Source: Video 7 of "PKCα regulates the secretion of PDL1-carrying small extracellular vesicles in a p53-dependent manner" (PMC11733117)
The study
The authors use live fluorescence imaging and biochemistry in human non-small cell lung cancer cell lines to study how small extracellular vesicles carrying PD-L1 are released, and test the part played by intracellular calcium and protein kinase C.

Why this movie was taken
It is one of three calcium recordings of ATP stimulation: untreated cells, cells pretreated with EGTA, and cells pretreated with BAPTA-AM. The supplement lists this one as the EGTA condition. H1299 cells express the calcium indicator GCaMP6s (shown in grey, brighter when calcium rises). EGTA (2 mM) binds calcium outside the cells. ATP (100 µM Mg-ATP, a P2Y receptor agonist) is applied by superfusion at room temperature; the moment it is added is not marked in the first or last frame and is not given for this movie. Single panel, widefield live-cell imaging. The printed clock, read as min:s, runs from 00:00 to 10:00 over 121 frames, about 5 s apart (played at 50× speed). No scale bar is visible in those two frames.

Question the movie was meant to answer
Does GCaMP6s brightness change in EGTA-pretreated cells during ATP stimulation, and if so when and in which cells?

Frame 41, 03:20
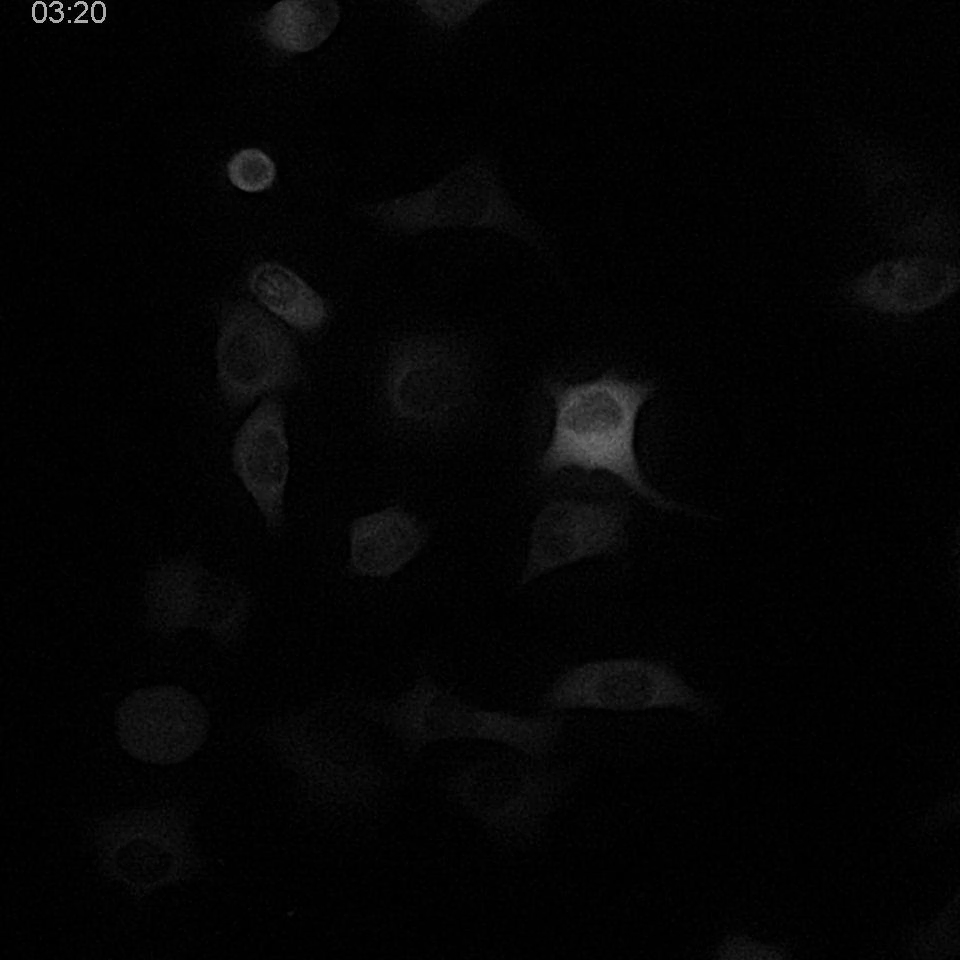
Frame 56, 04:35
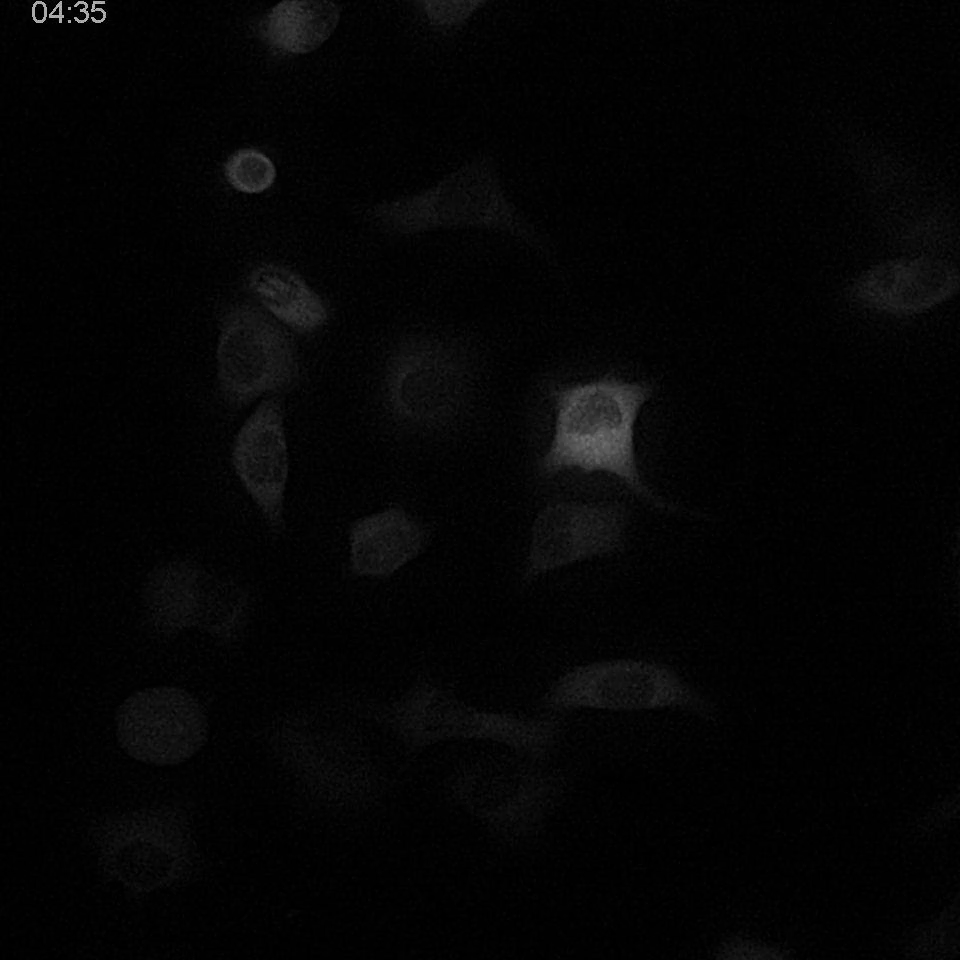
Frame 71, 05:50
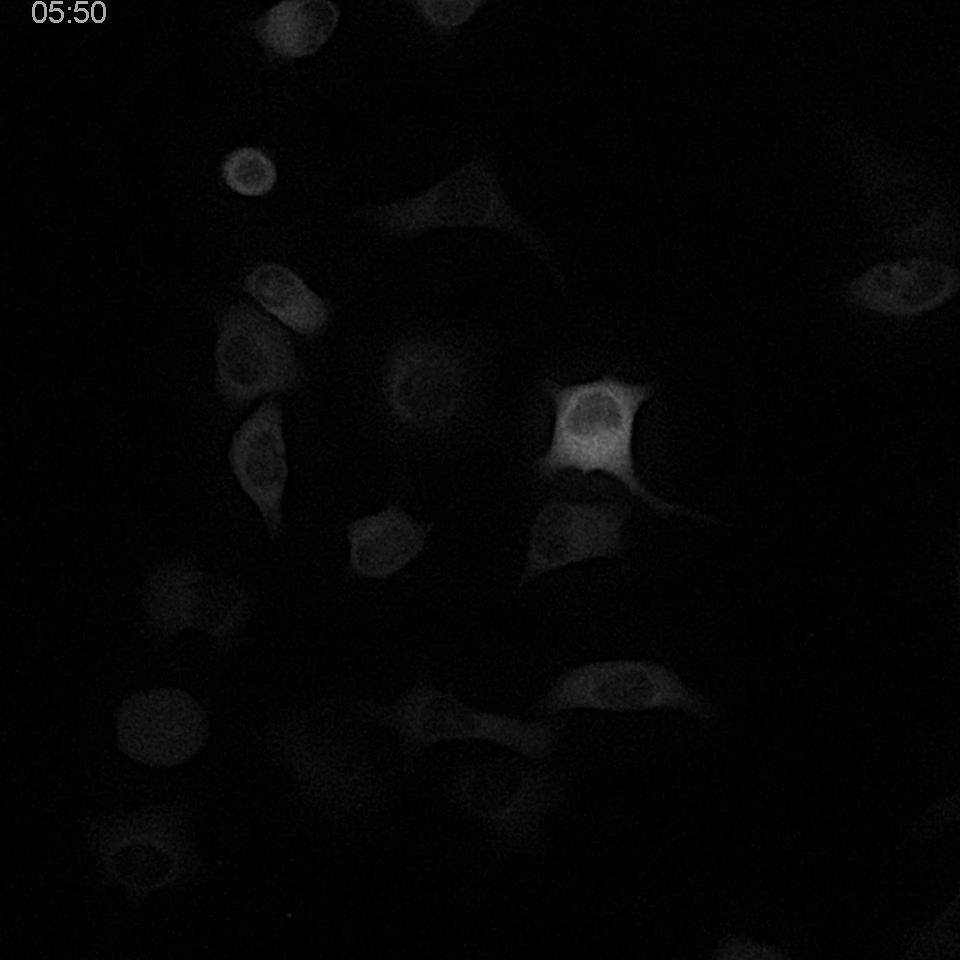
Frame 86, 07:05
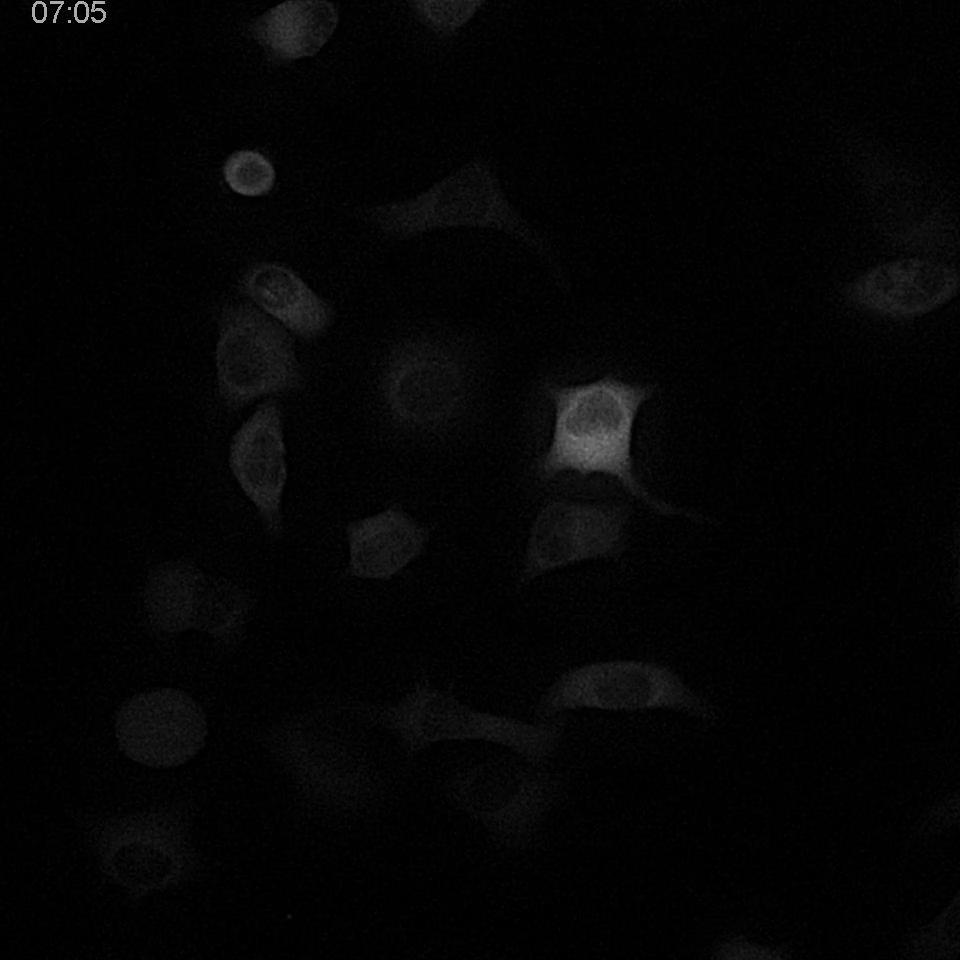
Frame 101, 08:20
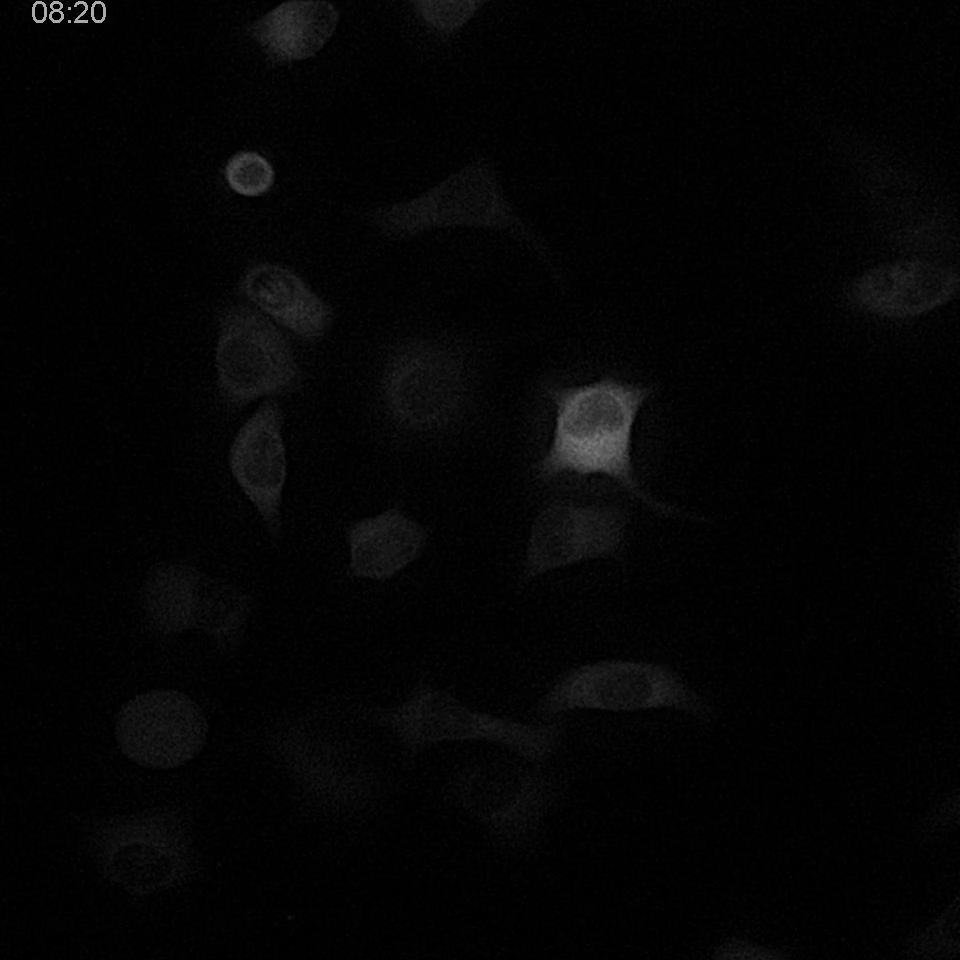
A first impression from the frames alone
Even the first, store-type phase of the ATP response is missing when only outside calcium is bound. Seen: no cell brightens abruptly, oscillates or shows a wave in any frame sampled from 03:05 to 10:00, and earlier notes found no brief whole-cell deviation above about 7% apart from the shared refocus. Known: Gq-coupled P2Y receptors release ER calcium through IP3 receptors, so outside EGTA normally removes the sustained phase and spares an initial peak. According to the earlier notes, nearly all untreated cells rise from 03:05, and a few cells still rise slowly under BAPTA-AM. The chelator kept outside the cell therefore silences the field more completely than the one loaded inside it. Inference: the ER stores were drained during EGTA pretreatment, or H1299 cells depend on calcium entry (for example P2X-type) more than a P2Y account expects, or P2Y signalling itself weakens under EGTA. Failed delivery of ATP in this run cannot be excluded, because no cell in this field responds.

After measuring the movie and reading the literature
EGTA-treated lung cancer cells show no ATP response
In one movie of lung cancer cells whose outside calcium was bound by EGTA, none of 23 measured cell regions brightened after ATP should have arrived, not even briefly, but the movie cannot tell emptied internal stores from a failed or weakened stimulus, and the paper's own figure already shows this flat field.

The mechanism cannot be settled here. No ER calcium reading, ionomycin or thapsigargin challenge, calcium restoration, delivery tracer or second EGTA dish exists. What can be settled is the observation.

ATP acting through P2Y receptors should release calcium from internal stores and then draw it in from outside. Binding outside calcium should remove the second phase and leave the first. In the EGTA movie 0 of 23 measured regions show either. Every short rise after 03:00 lies within the noise measured before ATP, and nothing appears between frames 64 and 118. Artificial 10% transients were recovered 96% of the time, though 5% ones only 56%. The same test flags 21 of 21 untreated regions and three of 20 BAPTA-AM regions, at similar resting brightness. A shared step at 04:55-05:10 coincides with a jump in sharpness and position, so it is a refocus, although a small response could hide beneath it.

The reader's further claim, that EGTA silences more completely than BAPTA-AM, does not hold up: 0 of 23 against three of 20 is inconclusive, and two of those three cells were already bright at the start.

Did ATP arrive? In all three ATP movies, cell-free background steps up evenly at frame 37 or 38; in untreated cells this comes one frame before most respond. Something was therefore switched in the EGTA dish on schedule. That is not proof that ATP reached the cells, and background jumps of up to 3% also occur in an unrelated movie.

I lean towards loss of stored calcium during EGTA treatment (about 40%). All 23 EGTA regions dimmed before ATP, from 1.24 times the pre-ATP level, with nearly constant sharpness, while untreated cells hardly changed (1.02). Against this reading, all 20 BAPTA-AM regions dimmed more (1.48), so dimming is not specific to emptied stores and could include bleaching or pH. Failed delivery (25%), an entry-driven response (15%), impaired signalling (12%) and an unseen small peak (8%) remain.

The flat field is already in print: Fig. 3d shows it before and 10 s after ATP. The text uses it as evidence that chelation worked and, in the passages read, does not remark that its P2Y-IP3 account predicts a surviving first peak. In human astrocytes that peak survives acute calcium removal; in adipocytes, AGS and goblet cells it survives wholly or mostly, while emptied stores abolish it in adipocytes. What is left as new is a count and a caution: in this one dish, EGTA cannot be read as blocking only calcium entry.

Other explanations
1. ATP did not effectively reach these cells (about 25%). For: 0 of 23 respond and there is no final positive control; the untreated field shows a shared dip at frames 48-51 (median 9.0 to 4.1 to 9.4 fold), perhaps interrupted flow (inference). Against: the background step at frame 37 matches those in the two movies with responses. It shows that something changed at the scheduled time, not that ATP arrived; Video 1 has smaller background jumps without any ATP step described (3.3% against 12-23%).
2. The ATP rise in H1299 is mainly calcium entry, P2X-type or entry-triggered release (about 15%). For: loss of entry alone would give this result; the untreated rise is sustained for 7 min. Against: ATP peaks in AGS cancer cells survive calcium removal. No receptor pharmacology here.
3. Signalling or sensor weakened by EGTA itself, for example acid released when EGTA binds calcium in 10 mM Hepes (about 12%). For: buffer chemistry (inference); resting signal falls in 23/23 regions. Against: pH after mixing is not reported; untested.
4. A store peak too brief or small to see, or hidden under the refocus (about 8%). For: 5 s sampling; 5% transients found only 56% of the time. Against: 10% transients with a 20 s decay found 96% of the time.

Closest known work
Nearest for the observation: the source paper PMC11733117 (opened), Fig. 3d, same field flat at 10 s. Left as new: only the count (0/23), the absence of later responses outside the refocus, and the remark that the store phase is missing too.
Nearest for the biology: PMC5601250 (opened), human astrocytes, 100 uM ATP at 20 C; outside BAPTA added just before ATP leaves the peak and removes the sustained phase. Same agonist dose; differs in cell type, acute chelation and result.
PMC5813502 (opened): 3T3-L1 adipocytes; calcium-free medium lowers the peak by 30% and removes the plateau; thapsigargin abolishes the response.
PMC6584115 (opened): AGS gastric cancer cells; ATP peaks similar with or without outside calcium.
PMC11427011 (opened): goblet cells; 2 mM EGTA lowers the ATP peak from 687 to 506 nM, not to zero.
PMC5839777 (opened): HeLa, histamine; BAPTA-AM and membrane-permeant EGTA-AM, calcium maps at 8 s, fusion not reduced.
PMC3891320 (opened): 16HBE; EGTA spares pressure-induced ATP release; different stimulus.
PMC12167414 (opened): resting calcium fluxes in astrocytes; background only.
No ATP plus EGTA paper in H1299 was found in ten searches; only openly licensed titles and abstracts were searched.

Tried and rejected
Frame 37 brightening as a small store response: rejected, a uniform background offset; cell signal above background changed by about -1 to +3%. Frames 60-63 as a delayed response: refocus. Slow rises in regions 2 and 20: edge, drift and focus. Late oscillations or rises in frames 64-118: none above noise. Low sensitivity: rejected for 10% transients of 20 s decay. Dim sensor: rejected, resting brightness similar in the three movies. Early signal fall as plain defocus: unlikely, sharpness nearly constant to frame 31. EGTA stronger than BAPTA-AM: not established (0/23 against 3/20).

